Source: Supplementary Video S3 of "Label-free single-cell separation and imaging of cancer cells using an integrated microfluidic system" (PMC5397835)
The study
The authors bond an acoustic chip, meant to sort and concentrate cells by their acoustic properties, to a dielectrophoresis (DEP) chip, meant to hold single cells for imaging. They test it with live DU145 human prostate cancer cells mixed with blood mononuclear cells (PBMCs).

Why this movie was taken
It views the DEP chip downstream of the acoustic chip while sorted sample flows in. The chip floor carries an array of microwells, 24 µm wide and 4 µm deep, over transparent electrodes (5 V, 5 MHz); the wells themselves are not marked in the frames. The stated flow into this chip is 4 µL/min. Cancer cells are pre-stained with an orange fluorescent dye (CellTracker Orange) that labels whole cells and reports no activity. It is a single-panel fluorescence view with no clock or scale bar. Frame interval, playback speed, flow direction in the image, cell concentration, acoustic voltage and whether PBMCs would be visible are not stated.

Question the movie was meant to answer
What do the cancer cells do as they flow over the microwell array after acoustic sorting?

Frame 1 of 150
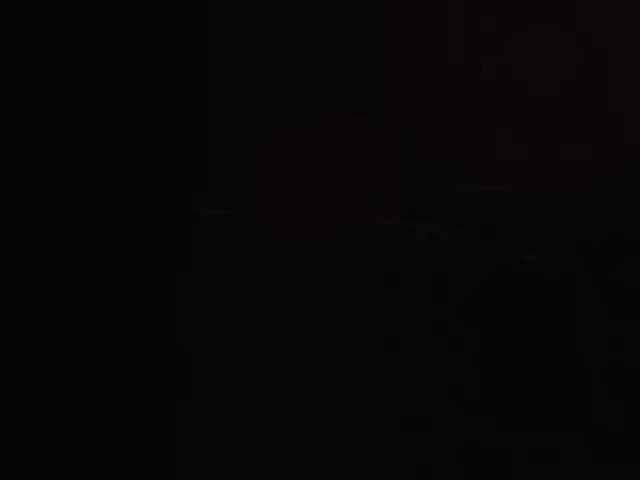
The system is a suspension of DU145 prostate cancer cells, detached from any substrate and carried by flow, so their movement here depends on their physical properties rather than on crawling. DU145 cells are epithelial and, once suspended, typically round up to roughly 15-20 µm, larger than most blood mononuclear cells. The acoustic radiation force scales with cell volume (PMC8717332), which helps the upstream chip enrich them. Over the microwells, an intact plasma membrane acts as a thin capacitor. At 5 MHz the field largely passes through it and polarises the cytoplasm, so a cell can be drawn toward strong field at a well if its interior is more polarisable than the medium. That needs a poorly conducting medium: in a similar microwell device, PC3 prostate cells were not trapped once saline made up 10% of the buffer (PMC7019789). A 24 µm well suits one such cell, but at 4 µm deep it leaves most of the cell exposed to drag. The movie therefore tests whether the field's hold can beat the flow.

At the start, no cell is clearly held: the field is almost dark, with no distinct round, CellTracker-bright body. A few very faint, elongated streaks lie roughly along one axis, and are probably stained cells blurred by transit during exposure, though a video fade-in or fixed chip features could also explain them. One frame cannot show motion, capture or viability.

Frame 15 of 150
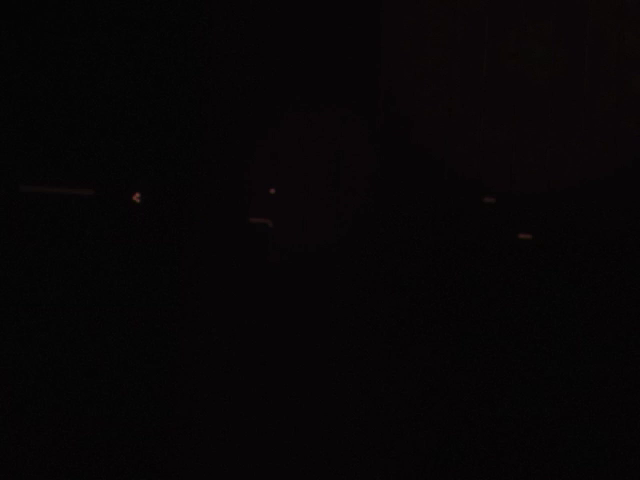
Some DU145 cells have now stopped against the flow while others keep travelling. The faint early streaks are therefore best read as moving cells, since CellTracker-bright streaks keep changing place and those followed move in one direction. A compact group of about three touching cells arrives, probably already clumped, and stays put; a single cell later stops downstream of it and also holds. Positive DEP at wells is the likely hold, though adhesion to the floor could look the same at this stage. Clumping suggests cell-cell adhesion or attraction between polarised neighbours, so single-cell occupancy is not guaranteed.

Another cell's streak bends sharply sideways at the held single cell's position along the flow. Drag alone would not readily turn it, so the field is probably pulling it toward a well; its capture is not yet shown. Farther downstream, one cell slows while another creeps in surges: it nearly halts three times, at places about seven cell widths apart, and moves on each time. Something evenly spaced along the floor is braking it without holding it, which fits repeated field maxima better than uniformly slow flow.

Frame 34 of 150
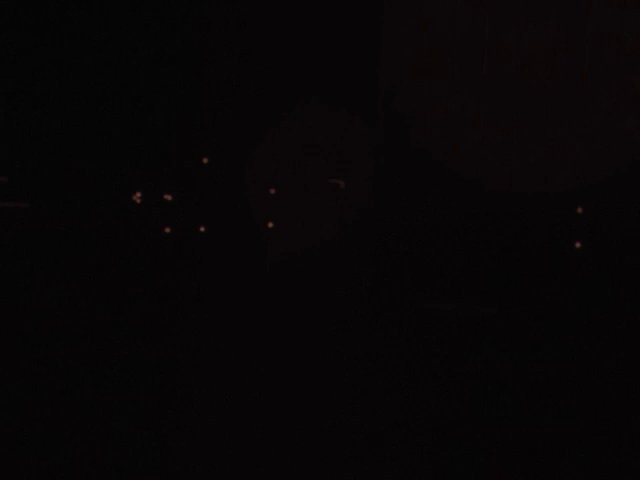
Positive DEP is probably capturing DU145 cells faster than flow can strip them off: a doublet and six more single cells stop, and no filled site empties. Their near-constant spacing, in multiples of one pitch along and across the flow, matches the microwell array and makes random adhesion to the floor unlikely. The cell that swerved earlier did stop, beside the held single. Two later cells also turn sharply sideways: one is now held, the other is still turning about two pitches downstream of the held single, consistent with polarised cells being drawn into field maxima at wells.

Capture is not immediate. The two slow downstream cells travel several pitches before stopping side by side. The creeping one nearly halts once per pitch, at successive well columns, until the last holds it. Each well thus brakes a passing cell, but cells probably have to come low and close enough for this short-range force to beat drag. Faster cells, seen as long streaks, are probably higher in the channel.

Most new captures are single, but the trio persists. The doublet touches the trio, slips past within about two frames and stops one pitch downstream, so a filled well can brake later arrivals without keeping them, and a pair can load one well.

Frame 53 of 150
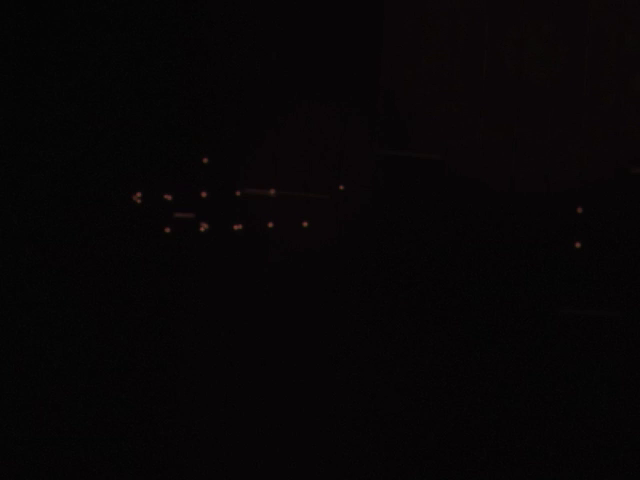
DU145 capture is now filling gaps between occupied wells: five new sites hold cells and none has emptied, so positive DEP still outcompetes drag. The cell that was turning sharply has settled on the array, completing the inward pull inferred earlier. Newcomers travel between the two main rows past filled wells, then stop at nearby empty ones, making two nearly continuous rows. This narrow band probably reflects where the flow delivers cells, perhaps after acoustic focusing.

One new site fills with two cells at once: a single streak stops and resolves as a touching pair, probably a travelling doublet. Pre-formed doublets are not the only route to crowding, though, because a well that held one cell is touched by another as the interval ends, too recently to test its hold. Polarised cells can attract one another, and a 4 µm well offers little steric exclusion.

Fast entry does not rule out capture. A faint streak covering over two pitches per frame curves into an empty middle-row well and stops within about three frames. Of two more crossing over held cells, one has already shortened from about two pitches per frame to one, while the other barely slows, probably because it travels higher. Some faintness comes simply from speed, which spreads each cell's light along its path.

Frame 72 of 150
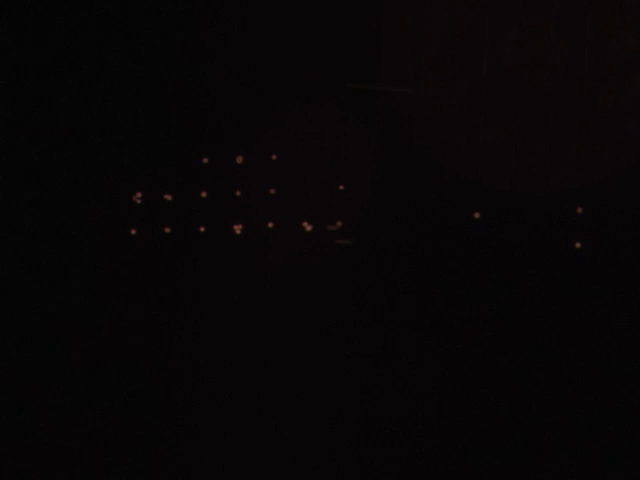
Secondary capture is now proving reversible: DU145 cells crowding an occupied well slip on, while the first cell returns to the same position and brightness and so probably never left. The well I said was touched by a second cell is back to one; almost at once the touching pair one pitch downstream becomes a trio, probably by receiving that cell. Farther along the same row, a newcomer touches a single on its upstream side, then rolls round it to the downstream side. When a third cell arrives upstream, the three line up briefly; the downstream one is shed and reaches the next empty well, leaving a pair. In the third row, a cell skirts a newly filled well and stops one pitch on.

The first cell probably takes the strongest field and sits deepest, leaving later cells exposed to drag, which swings them to the lee side and peels them off. Overflow therefore moves to the next well, filled or empty. This sorting is incomplete, since the trios persist.

Five new sites hold cells and none has emptied. The fast cell that crossed over held singles slows to a creep, passes several more pitches and stops alone far downstream, so missing many wells does not prevent capture.

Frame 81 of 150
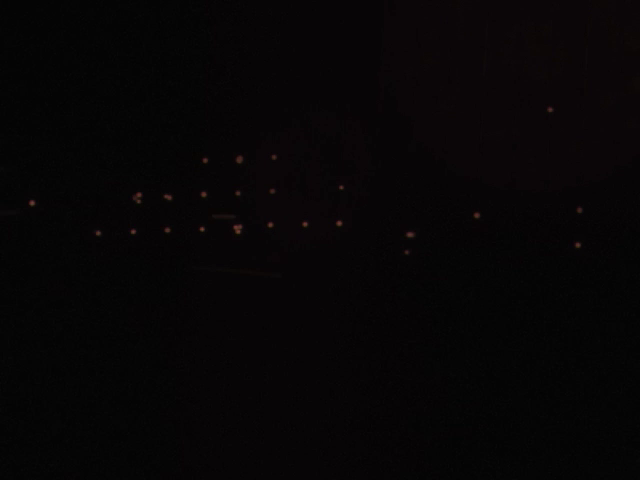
Overflow DU145 cells do not always load the next empty well. One cell leaves the pair, briefly touches the next held single, then slips past that too. Its streak shortens and lengthens as it continues between rows, suggesting that each well's field brakes it without trapping it. It passes the next empty site off-centre and ends two pitches on, slow but not clearly held: cells displaced sideways probably miss the strongest field.

Four new sites hold single cells, two upstream and two downstream, and none has emptied, so positive DEP still beats drag for well-seated cells. One of the downstream captures is a faint cell that skirted the lower row and stopped beyond it. The other lies far from the main rows: a long faint streak shortens step by step, hooks sideways and becomes a stationary cell. Faint, fast cells are thus again within reach, probably once they sink into slower flow and a well draws them in. Upstream captures show that earlier wells still had room.

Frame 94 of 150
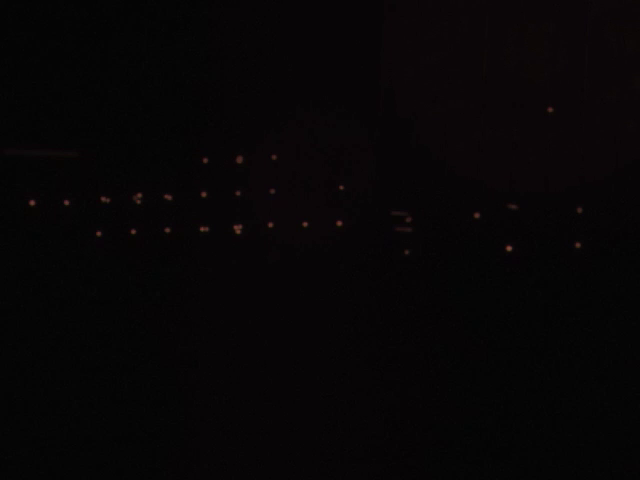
Positive DEP gives displaced DU145 cells repeated chances to be caught. The overflow cell I left drifting passes beside a held single, then stops in line with the array about three pitches on. Sideways displacement therefore delayed its capture rather than preventing it.

A burst of cells arrives upstream and two gaps fill almost at once, one with a single and one with a touching pair, making the middle row continuous over eight wells. Some cells are thus caught promptly, without a long creeping approach; their height and entry path probably decide this. Another slows along the lower row and joins a held single, making a pair that persists here, so occupied wells still attract latecomers.

The other cell that was moving between rows slows near a filled well but continues, consistent with braking too weak to trap it. Farther downstream another single stops, and three cells are still creeping past. Four new sites are occupied and none has emptied: retention remains stronger than one-cell selectivity.

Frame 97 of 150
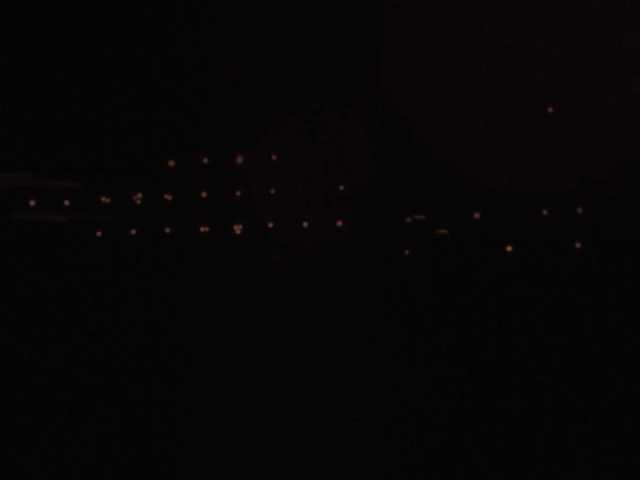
Positive DEP stops a fast DU145 cell within a few pitches, while slower cells slip past wells, so speed alone does not decide capture. The cell entering above the middle row shortens from a streak about two pitches long to one about a pitch long, drifts slightly sideways, then stops one pitch upstream of the upper row, extending that row to four wells. It probably passed nearby empty sites too high or off-centre, then came close enough to a well for the field to overcome drag.

Downstream, a creeping cell nearly stops against a held single, then peels away along the flow while the resident stays. This again fits a weaker hold for a second cell. Its neighbour slows alongside them, then speeds up, as expected if wells brake off-centre cells without trapping them. The third creeping cell becomes compact one pitch upstream of a held single, probably captured, though its hold is untested.

No held cell is lost, and more fast cells are arriving upstream.

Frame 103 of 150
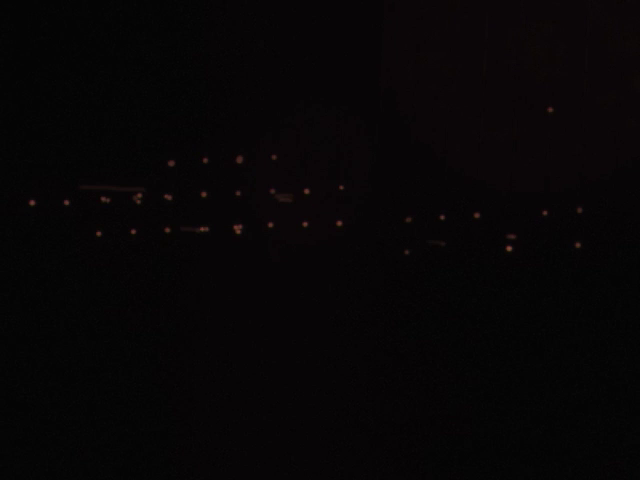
Positive DEP catches in one well a DU145 cell that another only slowed. The creeping cell that peeled away from a held single stops at the empty site one pitch on and stays there, so its capture was only deferred.

Two fast cells arriving above the middle row slow and diverge. The outer one overtakes and stops in the row's last gap, leaving ten occupied wells in a row. The other crosses to the row's far side, slowing to short parallel streaks, perhaps two cells travelling together, and slips past filled wells.

Along the lower row, a cell pauses against a single, then moves on to reach the pair, consistent with attraction to occupied wells without secure seating. A very faint, fast cell also slows steeply far downstream, probably as it nears the floor, but is not held. No resident is dislodged; the probable capture from the last note also holds, strengthening that reading.

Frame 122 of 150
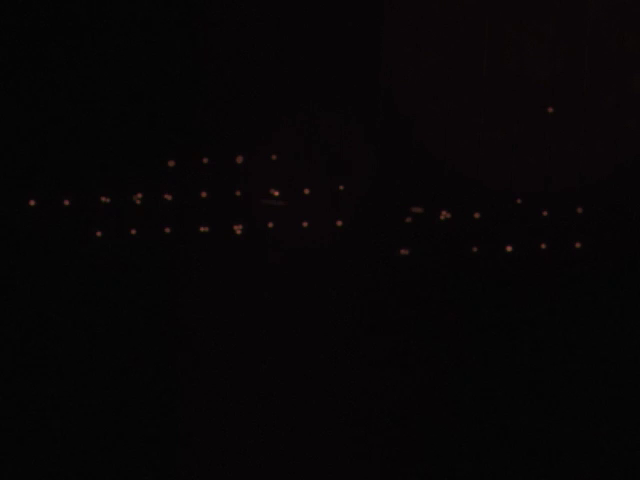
Positive DEP now adds more DU145 cells to occupied wells than to empty ones, four against two, because the wells in the main delivery path are mostly full. The parallel streaks were indeed two cells: they brake and move on side by side past several wells, then join a held single downstream, forming a trio that persists. Another newcomer tries three middle-row singles in turn. It sits against the first for about three frames, leaves as a companion arrives, pauses briefly at the second, and stays at the third, while the companion slips on.

Two creeping downstream cells, one of them the faint cell seen slowing, instead hook sideways into separate empty sites and stay, so both occupy wells alone. Their curved entry supports local field attraction over chance adhesion to the floor.

The cell that paused at the lower-row pair slips past it, the trio and the singles beyond, drifting outward until it joins a resident one row out. A faint, fast cell slows to near rest off the array positions, so its capture is uncertain. No first-seated cell is dislodged. Filling therefore probably favours crowding and downstream overflow, with contact at occupied wells strengthened by dipole attraction or cell adhesion.

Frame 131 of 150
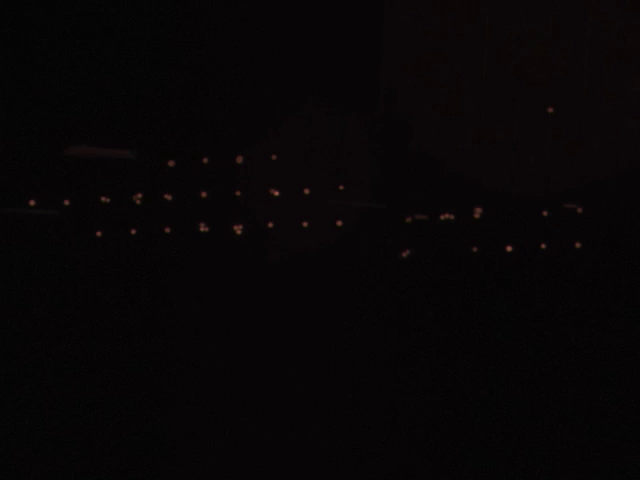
Positive DEP now adds DU145 cells only to occupied wells in this interval: no empty site fills, and no seated resident is lost. A newcomer passes three lower-row singles, then joins the pair and makes it a trio. Larger groups may offer more contact, though its path could equally explain this.

Downstream, a creeping cell makes the trio briefly four. Within a few frames one cell departs, leaving three in a line, and becomes the next single's partner. It first touches on the upstream side, then sits across the flow from the resident. The departing cell need not be the newcomer, since the group rearranges. Such shuffling suggests cells pressed together by field and drag rather than firmly glued. Another creeping cell touches the single upstream of this group and slides on.

The faint cell near rest off the array drifts away, passes a single and nears another, so its stop was not stable capture. A long, faint streak crosses the middle row, shortening from about 2.5 to 1.7 pitches per frame; wells or slower flow nearer the floor are braking it, but nothing holds it yet. A broad streak upstream is probably a clump or several cells arriving together.

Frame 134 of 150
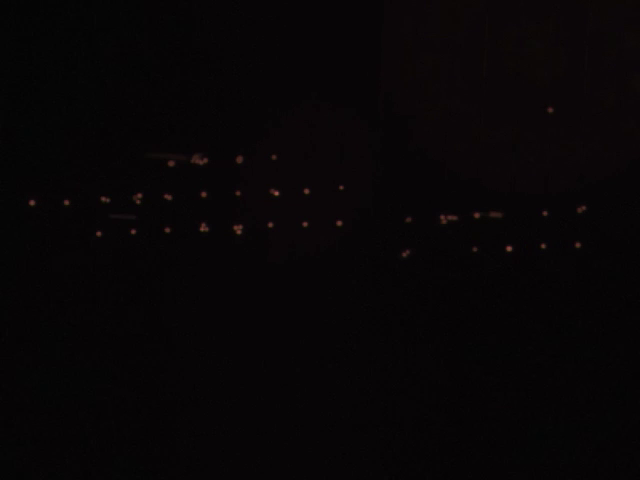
DU145 cells are now arriving as a loose cluster, which overloads one-cell trapping. The broad upstream streak shortens, splits into strands beside the first upper-row resident, and resolves into several touching cells against the next one. This confirms a group, though not whether it was clumped before entry; progressive braking fits positive DEP and slower flow near the floor. It has only just reached the site, so its hold is untested.

Downstream, a creeping cell makes the linear trio four, while the next resident's recent partner slides away along the flow. This again suggests that latecomers are held weakly. The cell that had drifted off the array touches the farthest resident, first across the flow and then downstream of it.

The long, faint streak keeps shortening as it reaches these groups and merges with their outline, so its fate is unclear. Another newcomer brakes between the two main rows but keeps creeping. No empty site fills and no resident leaves.

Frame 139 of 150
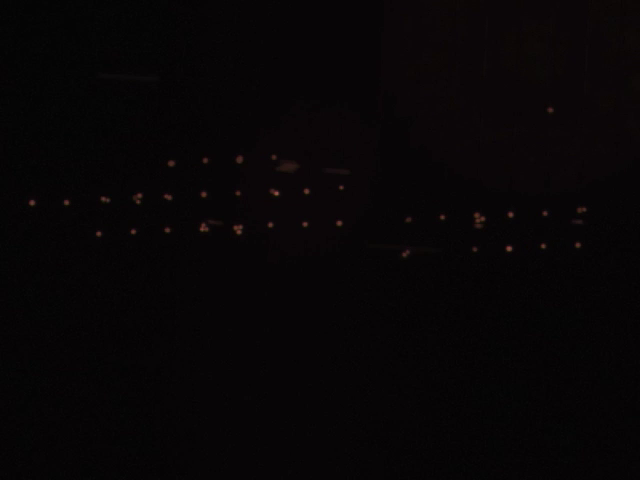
DU145 groups form at filled wells but often cannot stay there: DEP brakes the extra cells without seating them, while the residents hold. The loose cluster did not stick. It smears past the second, third and fourth upper-row residents, still roughly together and moving somewhat under one pitch per frame, and a faster streak pulls ahead; this is either a shed member or the faint cell arriving just behind it. Residents occupying the strongest field, drag on a large group, or height above the floor could each explain why it is not held here.

Downstream, the group of four collapses to its resident. The extra cells creep one pitch and gather at the next resident, making about four there, so crowding is passed along rather than lost. Just beyond, two travelling cells, probably the shed partner and the faint streak that merged with it, separate: one stops in the empty site and stays alone, the other slides on toward the farthest pair. Empty wells can therefore still seat overflow.

The newcomer between the main rows slows at a lower-row trio, then slips past. That trio and its neighbour persist, so some groups are stable, perhaps through better seating or adhesion.

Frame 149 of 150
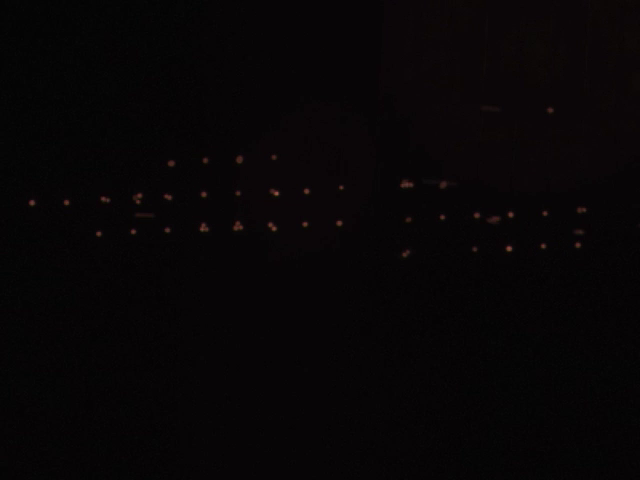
Positive DEP does capture the loose DU145 cluster. Having slipped past filled wells, it stops abruptly at an empty site in line with the downstream array, as about four touching cells. The cell or small clump ahead of it stops one pitch farther on, and both stay put. Empty wells probably offer the deep, strong-field seat that residents had blocked, so size alone did not prevent its capture.

A newcomer can also displace a long-held cell. In the lower row it settles on one side of a trio, making four for about three frames. The member on the opposite side, in place since that trio formed, then slides off and makes the next single a pair, while the newcomer stays. First-seated cells keep their places, but outer members can be exchanged, probably because they sit farther from the field maximum.

Downstream, the group of four sheds one cell, then two together, leaving its resident. The first reaches the gap beside the farthest pair, while the cell that was there drifts out of view. One fast, faint cell leaves only modestly slowed, whereas another shortens its streak toward the isolated far single but is not yet held. No site empties, but capture is incomplete and often not single-cell.

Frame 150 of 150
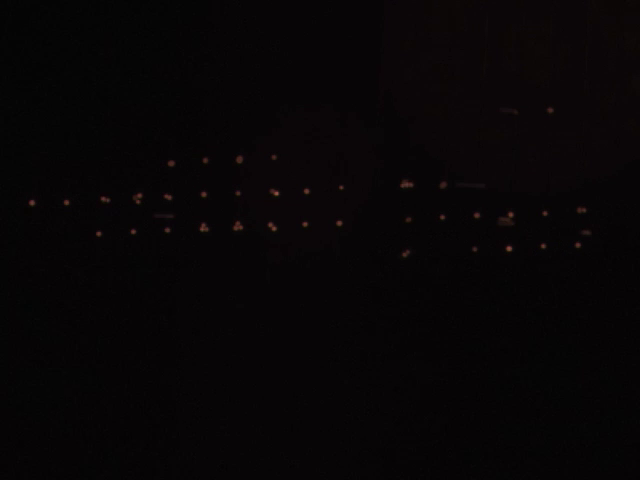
Positive DEP is probably seating one last DU145 cell as the movie ends. The faint cell approaching the isolated far single bends slightly sideways, and its streak ends in a compact bright spot one pitch upstream of that single, as if the cell came to rest at an empty well during the exposure. With no later frame, its hold is untested.

The other travelling cells are not seated. Two extra cells shed by the downstream group slide together to the side of the next resident, still blurred by motion. A slow cell creeps between rows past the last residents. The faint cell passing the captured clump now covers less than one pitch per frame, about a third of its speed on entry, so it is being slowed and its escape is not settled.

No resident moves. Overall, the cancer cells are captured in register with the array at 36 sites, none of which emptied once filled, but ten to twelve hold more than one cell. The movie has no field-off comparison, so DEP remains the best inference; the dye does not show viability, or whether PBMCs are present.

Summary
DU145 cells carried by flow are braked and held near microwells, most likely by positive DEP, which pulls polarised cells toward strong field against drag. Frame 1 shows no clearly held cell. By frame 15 a trio and a single have stopped, and by frame 34 stopped cells share one pitch, about seven cell widths, along and across the flow, matching an array. Cells occupy 19 sites at frame 72, 29 at frame 97 and 36 at frame 150, mostly along a few rows. Some cells swerve into sites; others pass several first, and one creeping early cell nearly halts once per pitch before it is held. Fast, faint cells are captured too.

As the main rows fill, latecomers pile onto residents (frames 103-131). They often roll to the downstream side, then slip on and stop downstream, while some pairs and trios persist. A loose cluster brakes at filled sites around frame 134, slips past them by 139, and stops at an empty site by frame 146. No filled site empties. However, an outer member of a long-standing trio is displaced by a newcomer at frames 140-146. Frame interval is unstated, so rates in seconds are unknown.

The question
The cancer cells slow, often veer sideways, and stop in register with the array. First-seated cells appear to stay, but a minority of cells are still travelling when last seen. Ten to twelve of 36 occupied sites hold more than one cell at frame 150, so retention at sites is reliable but not strictly single-cell.

The movie answers this partly. Capture and retention are clear: compare frames 1, 72, 97 and 150, with frames 134-149 showing crowding and overflow. It does not prove that DEP is the cause, because there is no field-off period and the wells are unmarked, although once-per-pitch braking and sideways hooks favour it. It cannot give capture efficiency, purity, viability or the fate of PBMCs, nor show how well acoustic sorting worked.

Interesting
1. First cells hold while latecomers often slip, roll round them or replace outer members, yet some groups persist. Residents may occupy the strongest field, with dipole attraction or cell-cell adhesion stabilising certain groups. The hold difference is well supported; its cause is uncertain. Switch the field off, step the flow, and compare low-calcium medium or P-cadherin depletion, since P-cadherin rather than E-cadherin maintains DU145 junctions in culture (PMC2910720).

2. Some cells stop promptly, while others cross many pitches or leave only modestly slowed. Height and lateral path probably explain most of this, but size, membrane capacitance or local medium conductivity could contribute; traces of saline cut trapping of PC3 prostate cells in a similar device (PMC7019789). Confidence is moderate for variability, low for cause. Track cells in three dimensions and measure size, single-cell dielectric spectra and viability.

3. The loose cluster slides past filled sites, then about four touching cells stop together at an empty one. Cell groups may therefore survive sorting, or form after it, and still be trapped; acoustic sorting of patient blood also recovers tumour-cell clusters (PMC11079855). I am fairly sure of its path, but unsure where it formed. Image the acoustic outlet, and compare freshly dissociated with deliberately clustered cells.

